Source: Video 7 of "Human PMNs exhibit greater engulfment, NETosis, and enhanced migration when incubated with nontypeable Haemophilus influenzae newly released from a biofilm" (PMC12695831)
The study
The authors incubate neutrophils (PMNs) from healthy donors' blood with three populations of NTHI (grown planktonically, collected from medium above a biofilm, or newly released from a biofilm by an antibody) and compare engulfment, NETosis and migration.

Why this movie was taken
It is one of three movies (7-9) of clinical isolate 1728. By file order it should be the planktonic, mid-log-phase population, but there is no caption or label, so this is inferred. Bacteria were left to adhere to glass, then PMNs were added and imaging began at once. Transmitted light (grey) shows cells; green is the membrane dye FM 1-43 on bacteria; red is pHrodo Red on bacteria, which fluoresces in acidic surroundings such as a phagolysosome. The authors scored NETosis by visible loss of PMN membrane integrity. Single field, 100x. Methods state images every 30 s for 20 min for this strain; the file has only 21 frames, so its frame interval is uncertain. No scale bar or clock.

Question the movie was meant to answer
How do PMNs behave with these bacteria over time, in red signal, cell shape and integrity, and number in the field?

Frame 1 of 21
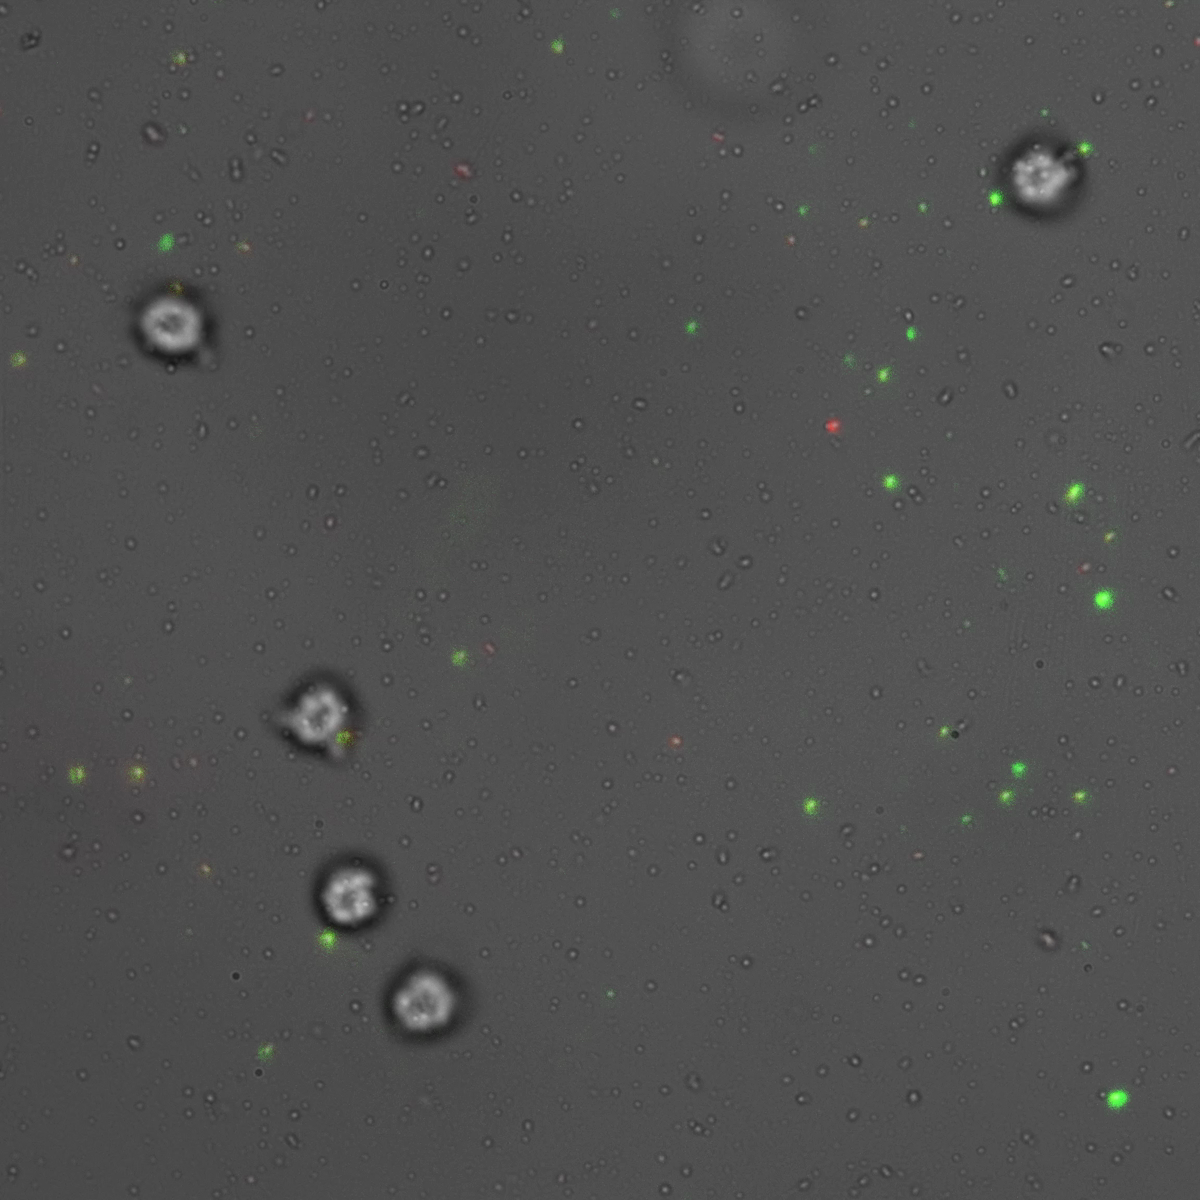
Neutrophils hunt bacteria by crawling, and they find them through formylated peptides, complement fragments and lipid mediators that drive actin-rich protrusions at the leading edge. On contact, receptors for complement and antibody pull the membrane around the bacterium. The phagosome then fuses with granules and, in time, can acidify, although in human neutrophils that had engulfed Candida the oxidative burst held it alkaline, near pH 8.5-9, for 20-30 min [PMC4401748, PMC6405516]. A neutrophil may instead release its chromatin as a NET, which in its lytic form ruptures the membrane. The experiment asks which of these responses NTHI 1728, probably planktonic, provokes.

At this point the neutrophils have only just arrived. Five are in focus, mostly round and compact with sharp, intact borders and granular, lobed interiors, so they have barely spread. A blurred disc at the top edge is probably a sixth still settling. One cell already puts out short protrusions, with a dual-labelled bacterium at its margin, and three others have labelled bacteria touching their edges; this is contact, not proven uptake. Most labelled bacteria lie free on the glass, among many more unlabelled, bacterium-sized bodies whose uptake the dyes could not report. Some free ones already show pHrodo signal, so faint signal alone cannot indicate a phagolysosome; a rise inside a neutrophil would be the meaningful change. No neutrophil shows lysis.

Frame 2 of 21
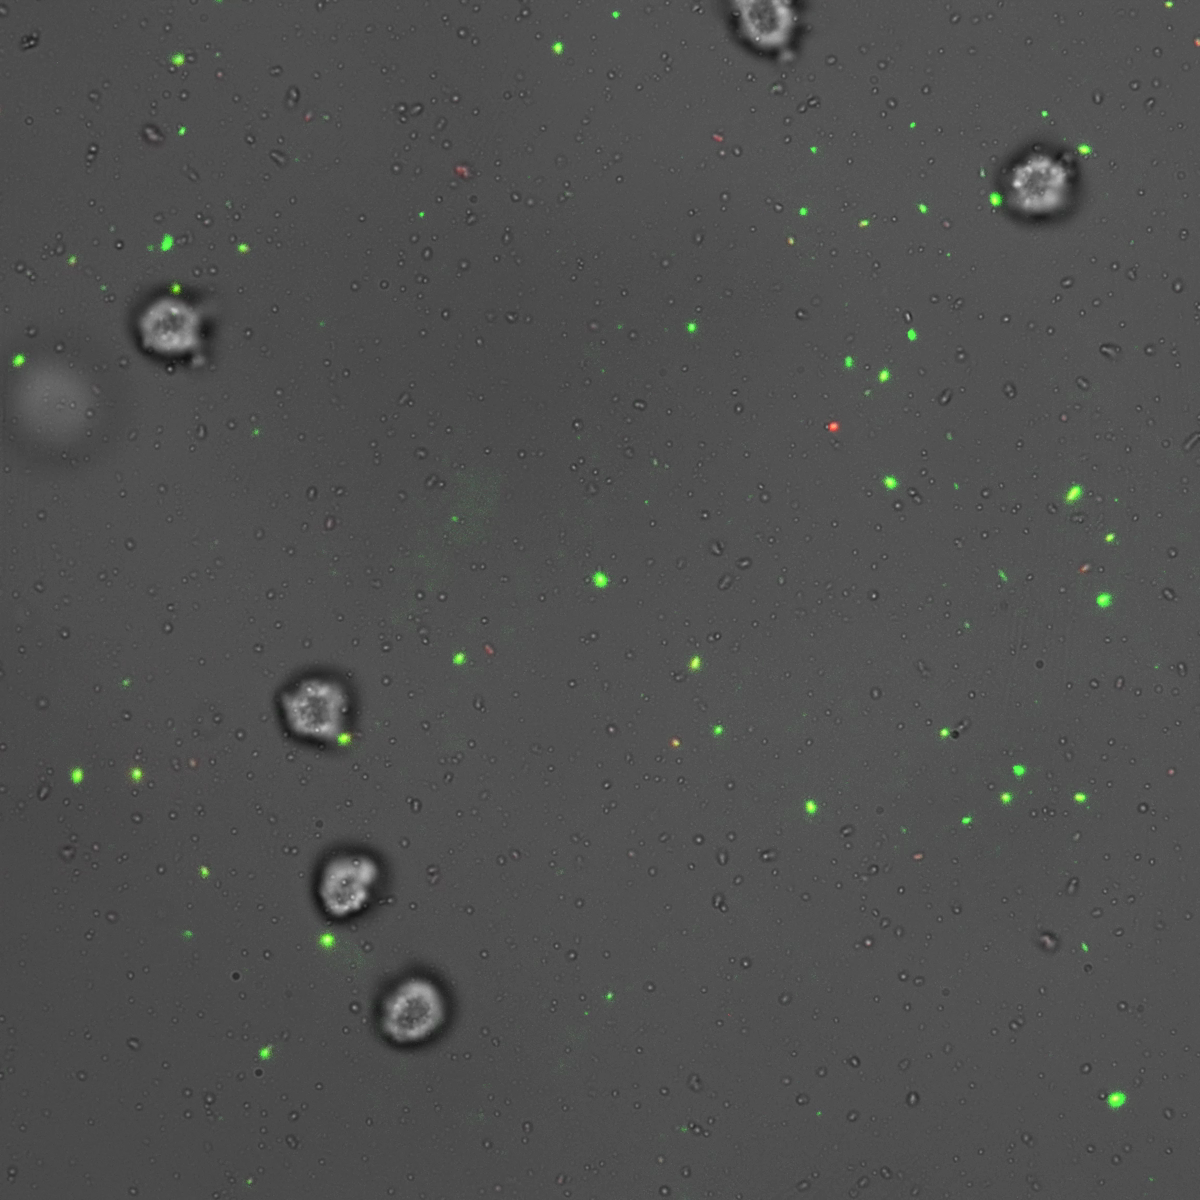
The neutrophils are moving from settling to adhering and are starting to rearrange their cortex. The blurred disc at the top edge has come into focus as a sixth cell, confirming the earlier guess, and another blurred disc at the left is probably a seventh descending. So early rises in cell number reflect sedimentation, not necessarily recruitment.

The cell that had short protrusions is now broader and angular, and its neighbour has a rounded bulge. Integrin engagement and local actin assembly probably drive these changes, before a stable front and rear form. The lower cells have shifted by only a fraction of a cell width, so directed crawling is not yet evident.

The angular cell still holds its bacterium at its margin, while its neighbour now sits slightly apart from the one it seemed to touch. FM 1-43 is brighter on free bacteria too, probably from sharper focus. No neutrophil has gained internal pHrodo signal or lost its border, so neither acidified uptake nor lysis is seen.

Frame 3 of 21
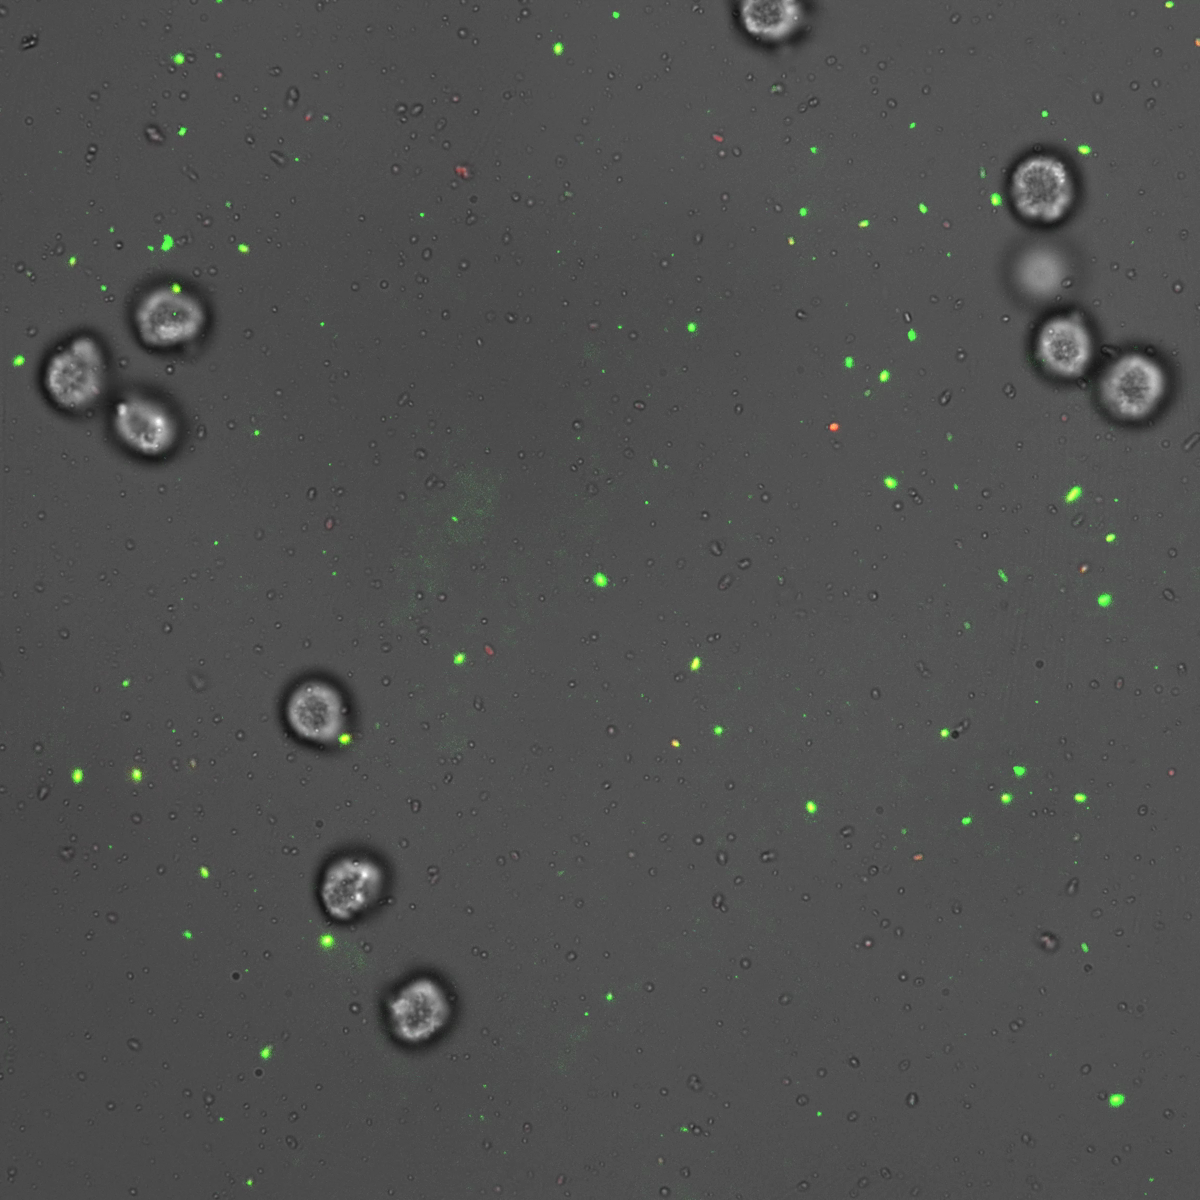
Neutrophils are still arriving, and most of the gain looks like sedimentation rather than recruitment. Ten cells are now in focus, up from six, and another blurred disc hovers among the right-hand group. On the left, one of the two newcomers is probably the cell seen descending earlier. The newcomers lie close to other cells, but crawling in between frames or attraction by neighbour-released mediators such as leukotriene B4 cannot be tested yet.

The earlier protrusions were transient: the angular cell is round again, with its bacterium still at its margin, and the upper-right cell is also smoother. Cortical actin is probably extending and retracting before any stable front forms, so my earlier "settling to adhering" reading was premature.

The upper-left neutrophil has broadened and shifted over an FM 1-43-labelled bacterium that stayed in place. This is closer contact, possibly early engulfment, but the bacterium could lie beneath the cell. No pHrodo rise appears inside any neutrophil, and all focused borders remain intact.

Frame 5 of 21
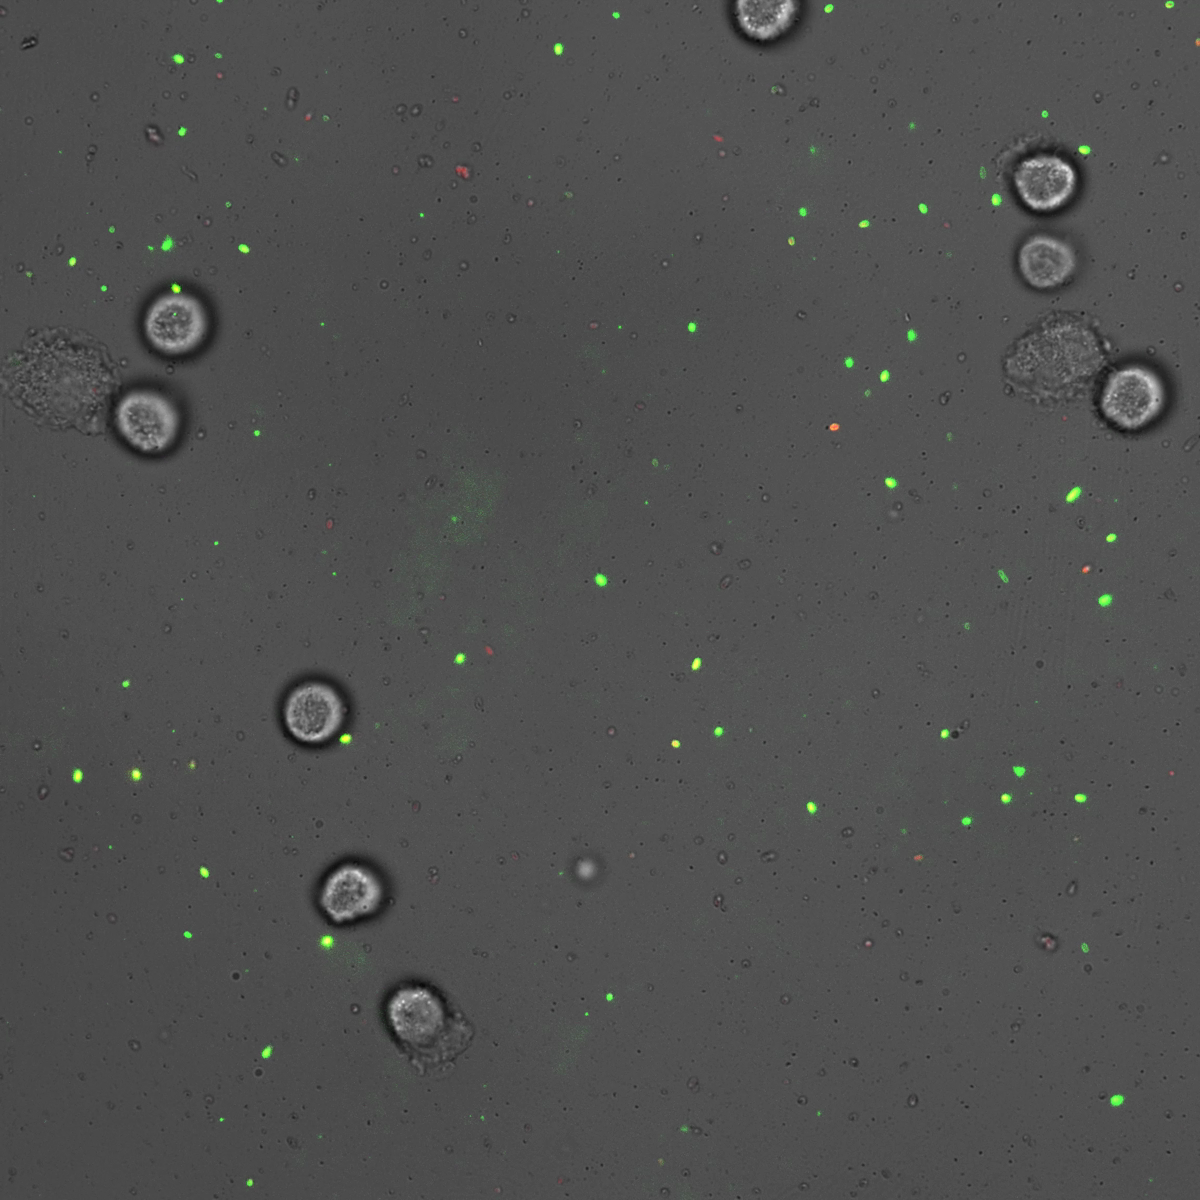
The neutrophils are now switching from rounded to strongly spread, and they do so quickly. Thin fringes first appeared at the base of several cells, and within one more frame the leftmost cell and one in the right-hand group flattened into broad, granular sheets with ruffled edges. The lower cell and the upper-right cell have sent out smaller, thin lamellae. Integrin adhesion and Arp2/3-driven actin assembly probably power this. A focal shift toward the glass may make these sheets clearer, but cannot explain the lost domes. The fringe-first sequence favours spreading over lysis, although the two flattest cells need watching, because membrane integrity cannot be tested directly here.

The left cell has spread over the site of an FM 1-43-labelled bacterium, whose signal has all but vanished; engulfment, displacement or dye loss could each explain this. The same cell now holds one pHrodo speck within its outline. A faintly pHrodo-positive rod already lay there before the cell landed on it, so this is a covered, possibly captured, bacterium rather than evidence of new acidification. The upper-left cell has rounded and drawn back, leaving its bacterium at the margin, so my earlier suggestion of engulfment there is weakened.

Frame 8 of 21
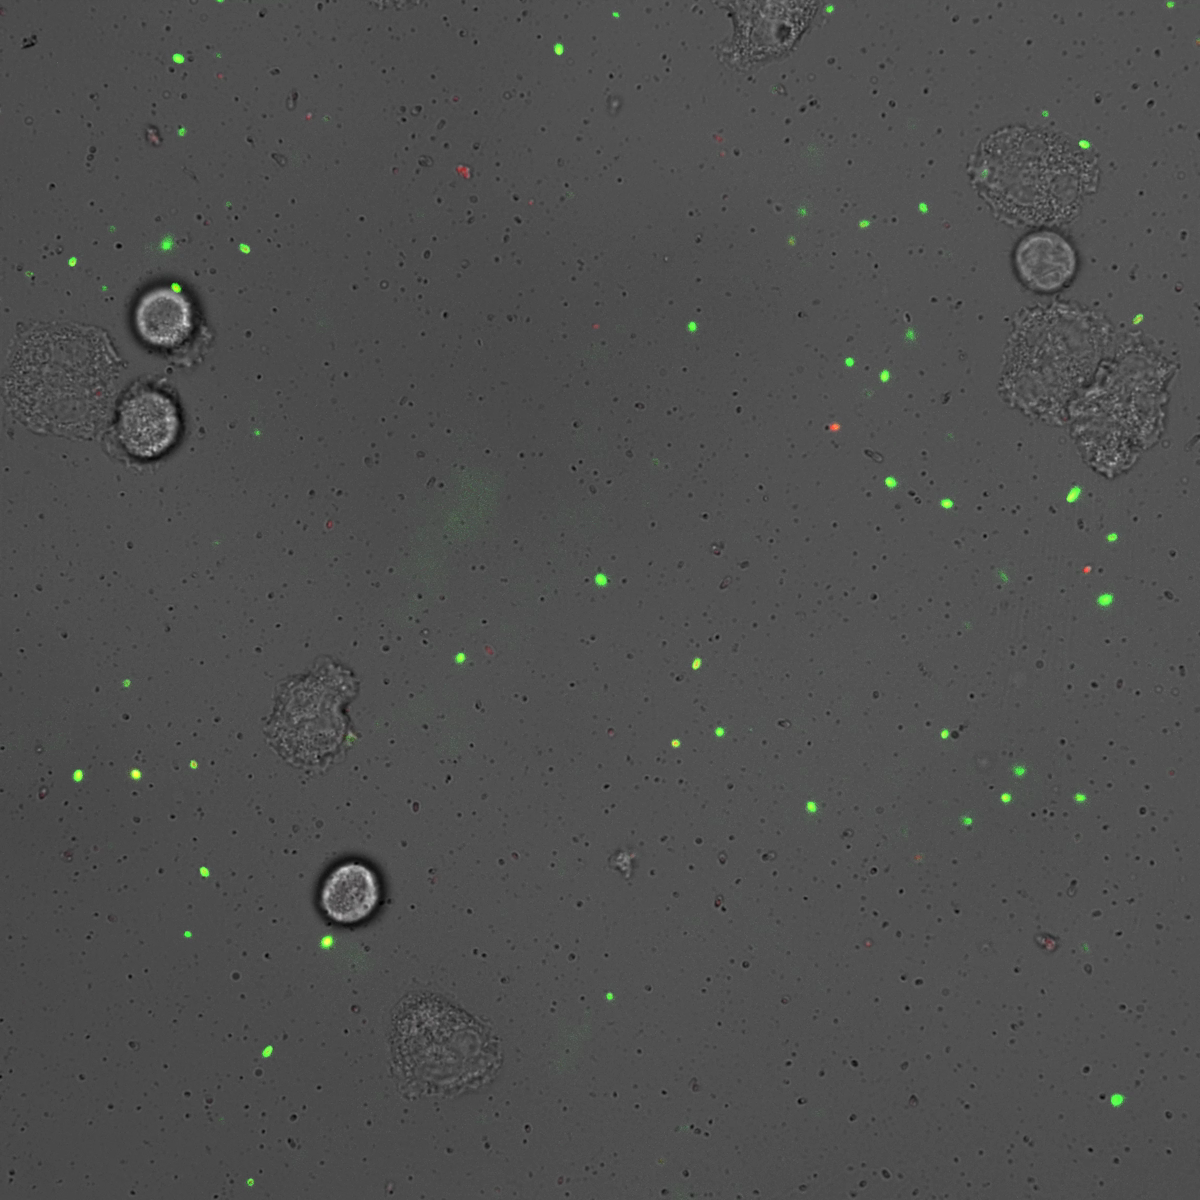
Spreading is now the population's main response, though each neutrophil starts at its own time. Seven of eleven cells are flat, up from two, while four still keep a rounded body. Each cell loses its dome within about one to two frames. In the upper-right and lowest cells a thin skirt formed first and the body then sank into it, as expected if adhesion and actin assembly pull the cell onto the glass. The two upper-left cells are now beginning their own fringes.

Bacteria touched by this advance lose FM 1-43 signal. The middle cell's long-held bacterium dimmed sharply as that cell flattened, and a bright one beside the upper-right cell vanished beneath it, while a smaller one nearby stayed visible within the spread sheet. Most free bacteria stay bright, so bleaching alone is unlikely; engulfment, displacement or dye transfer remain possible. The only internal pHrodo is the speck the leftmost cell covered on landing.

The lower-right cell keeps reshaping its edge, suggesting it is alive. The fainter, ragged sheets could be thinly spread or starting to lyse; neither is established. The eleven cells all remain. The granular rim of another has just spread into view at the top border, so it is a neighbour widening and not an arrival from above.

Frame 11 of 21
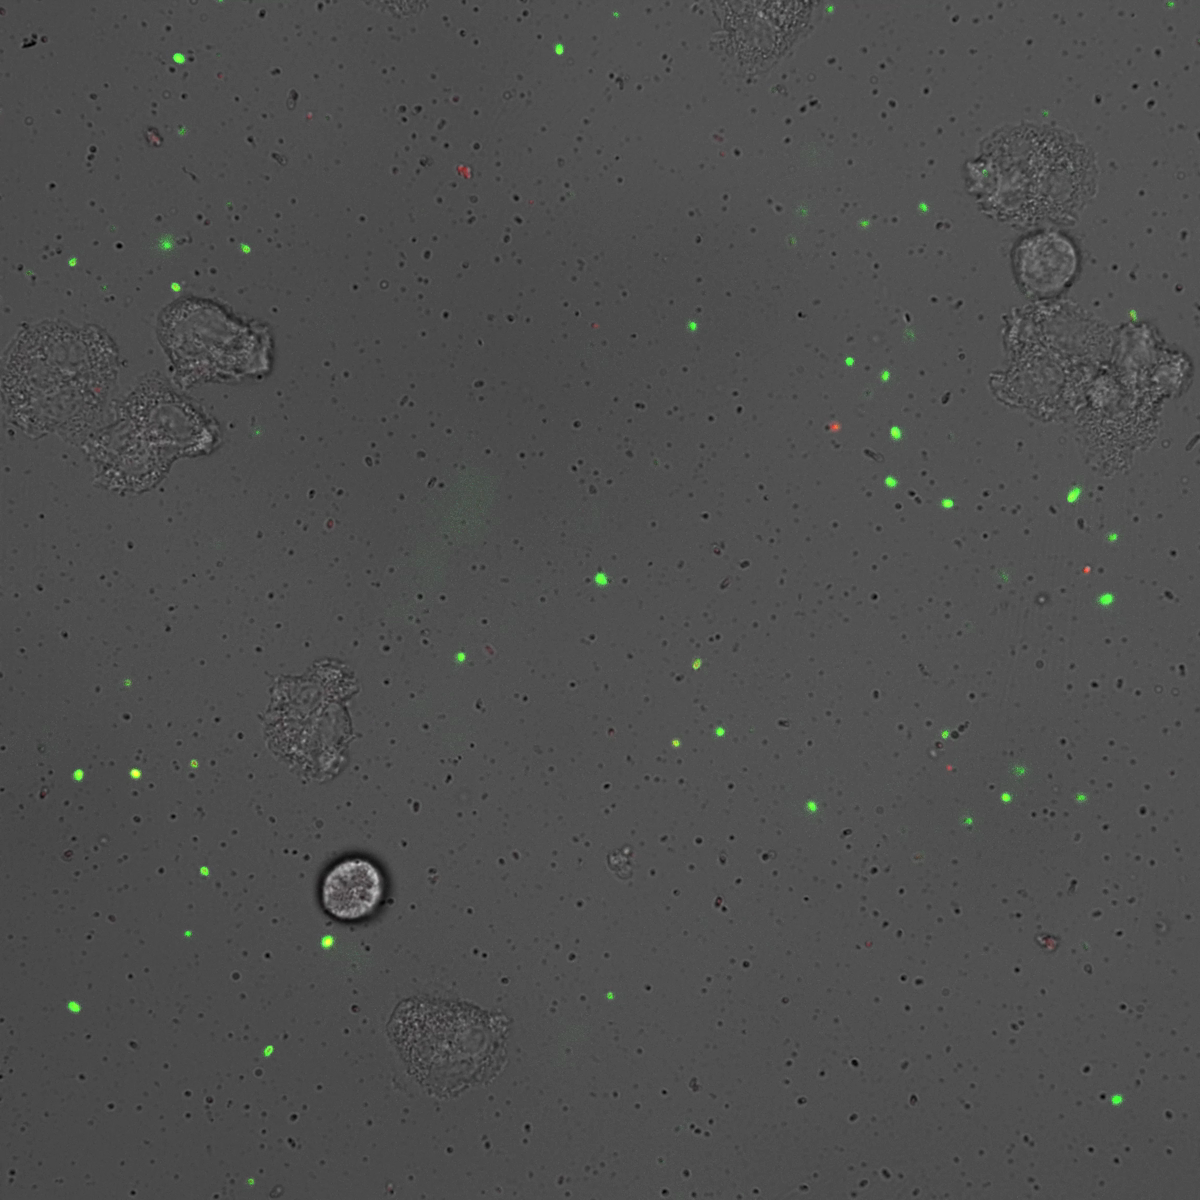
The remaining spreaders are completing the switch, and some flat neutrophils are now reorganizing into asymmetric, ruffling cells. Nine of eleven are flat. The two upper-left cells sank into their earlier fringes, the lower by the next frame and the upper over about two, confirming the skirt-first sequence. The upper one shifted toward its fringe, leaving its bacterium outside on the glass, so that contact led to neither capture nor pursuit.

In the right-hand group, one flat cell has pushed a thick lobe outward while its former lower end thinned, and the upper-right and lowest cells have new marginal ruffles. Local actin assembly with contraction elsewhere probably drives this, arguing against lysis in these cells; net migration remains small.

The upper-right cell has made the clearest capture so far. The dual-labelled bacterium that had sat still beside it was drawn about a tenth of a cell width inward, inside the cell's outline, and lost its FM 1-43 signal by the next frame. The glass-bound bacterium just outside stayed put and faded only slowly, so the cell moved it; engulfment is likely, although carriage on or under the membrane is possible. The middle cell's long-held bacterium lost its last signal too. Several untouched bacteria also dimmed, so bleaching or focus contributes. New bacteria have appeared away from cells, probably by settling. No clear internal pHrodo rise indicates acidified uptake.

